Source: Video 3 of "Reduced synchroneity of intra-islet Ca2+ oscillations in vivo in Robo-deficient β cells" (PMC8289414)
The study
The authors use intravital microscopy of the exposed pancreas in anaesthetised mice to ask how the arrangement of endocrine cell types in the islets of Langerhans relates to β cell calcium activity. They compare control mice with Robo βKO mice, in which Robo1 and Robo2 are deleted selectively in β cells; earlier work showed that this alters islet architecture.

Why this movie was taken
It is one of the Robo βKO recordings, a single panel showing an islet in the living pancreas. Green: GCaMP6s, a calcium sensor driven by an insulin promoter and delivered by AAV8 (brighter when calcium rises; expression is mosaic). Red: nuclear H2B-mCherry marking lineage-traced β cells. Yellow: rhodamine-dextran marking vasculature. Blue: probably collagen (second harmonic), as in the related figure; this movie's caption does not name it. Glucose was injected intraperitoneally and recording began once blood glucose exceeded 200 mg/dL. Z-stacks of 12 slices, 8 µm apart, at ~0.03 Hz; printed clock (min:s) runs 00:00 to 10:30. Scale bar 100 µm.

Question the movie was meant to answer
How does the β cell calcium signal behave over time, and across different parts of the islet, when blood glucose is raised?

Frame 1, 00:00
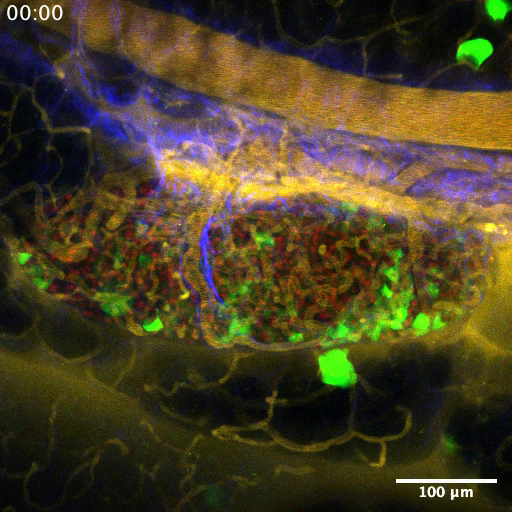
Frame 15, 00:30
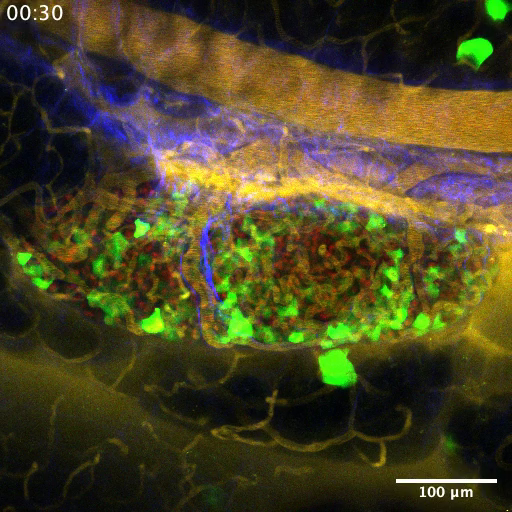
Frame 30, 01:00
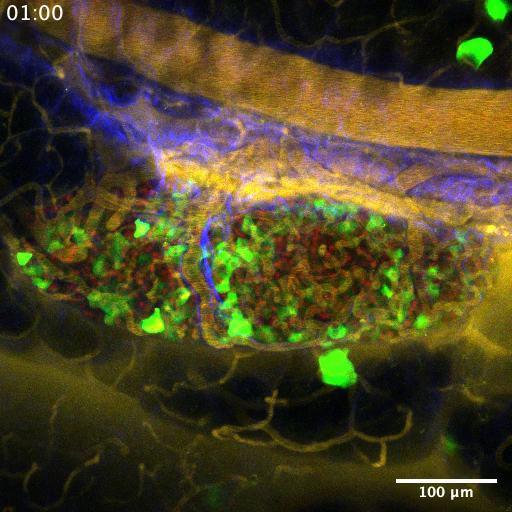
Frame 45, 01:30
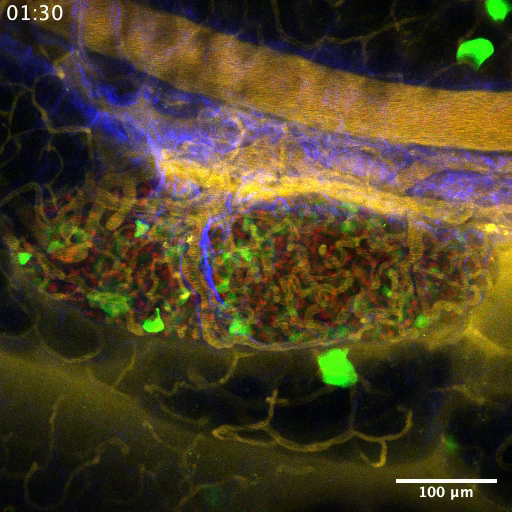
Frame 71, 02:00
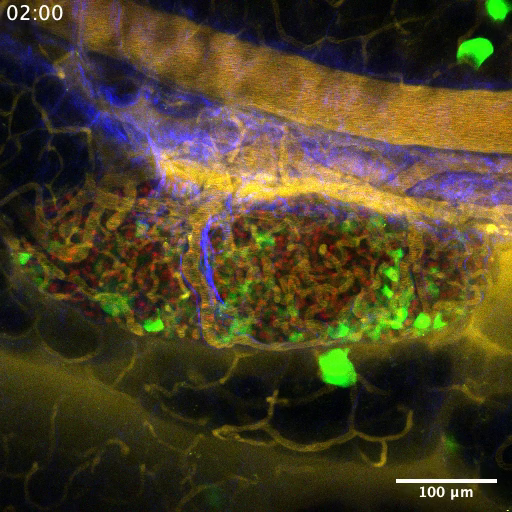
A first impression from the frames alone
One islet runs two β cell calcium rhythms, and the far end completes an extra cycle. The far-end β cells are high at about 00:00-00:30, 02:00-02:30, 03:30-04:00, 05:30, 07:00-07:30, 08:30-09:00 and 10:00-10:30, seven phases. The dividing-vessel cells reach about six in the same period. The regions are in opposite states at 03:00/03:30 and 05:00/05:30, and together at 02:30 and 08:30. Gap junctions normally hold one islet to one rhythm, so an extra cycle in one part means coupling across the boundary is too weak to lock them, or the two parts differ in metabolism. Caveat: 30 s sampling could fold a rhythm faster than 60 s into these apparent periods, and folding could even reverse the apparent lead.

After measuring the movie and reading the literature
Two calcium rhythms in one mutant islet
In one islet lacking Robo in its insulin cells, one end shows seven calcium peaks in ten minutes while most of the rest shows six, so the two parts drift apart by nearly a whole beat; the cause was not tested.

What was not tested comes first: coupling and β cell contact at the border, local glucose, and fast imaging of this islet. The cause is therefore inferred.

β cells in an islet normally rise and fall in calcium together. Here the movie gives 22 exposures at 30 s with drift under one pixel. Seven peaks appear in 12 of 17 far-end sites; none of the 43 sites beside the dividing vessel or in the smaller lobe has more than six. Five far-end sites have only five or six, so the count alone is not unanimous. Fitted periods separate better: 92-99 s in 17 of 17 far-end sites, 111-116 s in 40 of 43 slow-side sites; three smaller-lobe sites fit 144-149 s. The phase lead grows by about 0.75-0.9 cycle, nearly the extra cycle claimed.

Two corrections follow. Cells on both sides of the conspicuous vessel stay in step, so it is not the border; the change lies inside the larger lobe, where few sites report. And the far end sped up after about two minutes, so two fixed rhythms is too simple.

Coarse sampling cannot turn one steady shared rhythm into two: simulation within the observed band never reached the observed gap. Two different fast rhythms could still be folded, so true periods and the faster end remain open.

Of five other movies, one repeats it clearly. In Video 5, sampled every 5 s, the middle segment falls four times against three, although intervals are irregular. Video 4 is suggestive over two cycles. Two controls and a synchronous Robo βKO islet each move as one, but the authors show them as examples of synchrony.

The likeliest explanation is that areas are too weakly linked to entrain one another and differ somewhat in pace; both are needed. The authors propose weaker coupling through fewer β-β contacts with normal Cx36. Against a simple version, within-domain correlation is moderate, the paper splits the slow side into several areas, three of 16 controls are also poorly coordinated, and NOD islets show no significant correlation between coupling and coordination. Two abutting cell masses are not excluded.

Figure 4-figure supplement 1 already shows this islet, its far-end area, and six against five peaks, and the text describes areas that follow neighbours but not distant regions. Only the explicit reading as unequal cycle count and drift is left. It refines a published observation.

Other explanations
Rivals 2-4 can overlap with the main explanation.

1. One common stationary rhythm aliased by 30 s sampling: under 3%. In simulation the largest false gap was 0.014 (sine, 858 runs) and 0.017 (square, 860 runs) cycle/frame against 0.0475 observed. That test kept only well-fitted runs in the observed band. An earlier unrestricted run gave gaps up to 0.2465, which I attribute, without separate proof, to fits at the band limits. A common fast rhythm that drifts, with slices read at different times, was not simulated; the steady 112-116 s slow side argues against it. Two different fast rhythms folded to these values are not excluded, so true periods and which end is faster are open.

2. Change of pace or loss of lock in the far end, not two fixed rhythms: about 40%. For: first interval about 117 s then 88-98 s; 94 s with R2 0.88 from exposure 4 onward. Against: a gap exists in both halves.

3. Two abutting cell masses: about 20%. Red nuclei look continuous by eye in projection and the paper's map puts both areas side by side at z6-z8. Neither proves contact; few sensor-positive cells lie at the border.

4. Uneven glucose delivery: about 8%. 2-NBDG in other islets shows no regional delay; untested here.

5. Motion, focus or codec artefact: under 2%.

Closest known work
PMC8289414 (source, opened) is nearest: same islet, areas, traces and proposed cause. Left as new: only the explicit statement that areas differ in cycle count and drift by nearly a cycle.

PMC10803032 (opened at Cx36 passages): less Cx36 gives less synchrony and a sparser network. Same kind of mechanism; no unequal periods within one islet in the passages read.

PMC9274093 (opened at coordination passages): a NOD subset with lower coupling and coordination, but no significant correlation between coupling rate and calcium coordination, which weighs against a simple coupling account.

Not opened, leads only: PMC5743929, PMC1991600, PMC8021717, PMC8031451, PMC8119479. Benninger 2008, the likeliest place for an earlier report, was not found by search, so absence from print is not established.

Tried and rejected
Dividing vessel as border: rejected. One common stationary rhythm aliased: rejected within the tested band. Unrestricted alias simulation: uninformative. Drift, focus, interpolation: rejected. 111.9 versus 113.4 s across the vessel: not distinguishable, phase bounded. ROI 'far_bot' missed the bright cells and was not used. Dropped from my first version: 'a whole extra cycle', 'all 25 smaller-lobe sites share the slow rhythm', and Video 4 as a repeat.

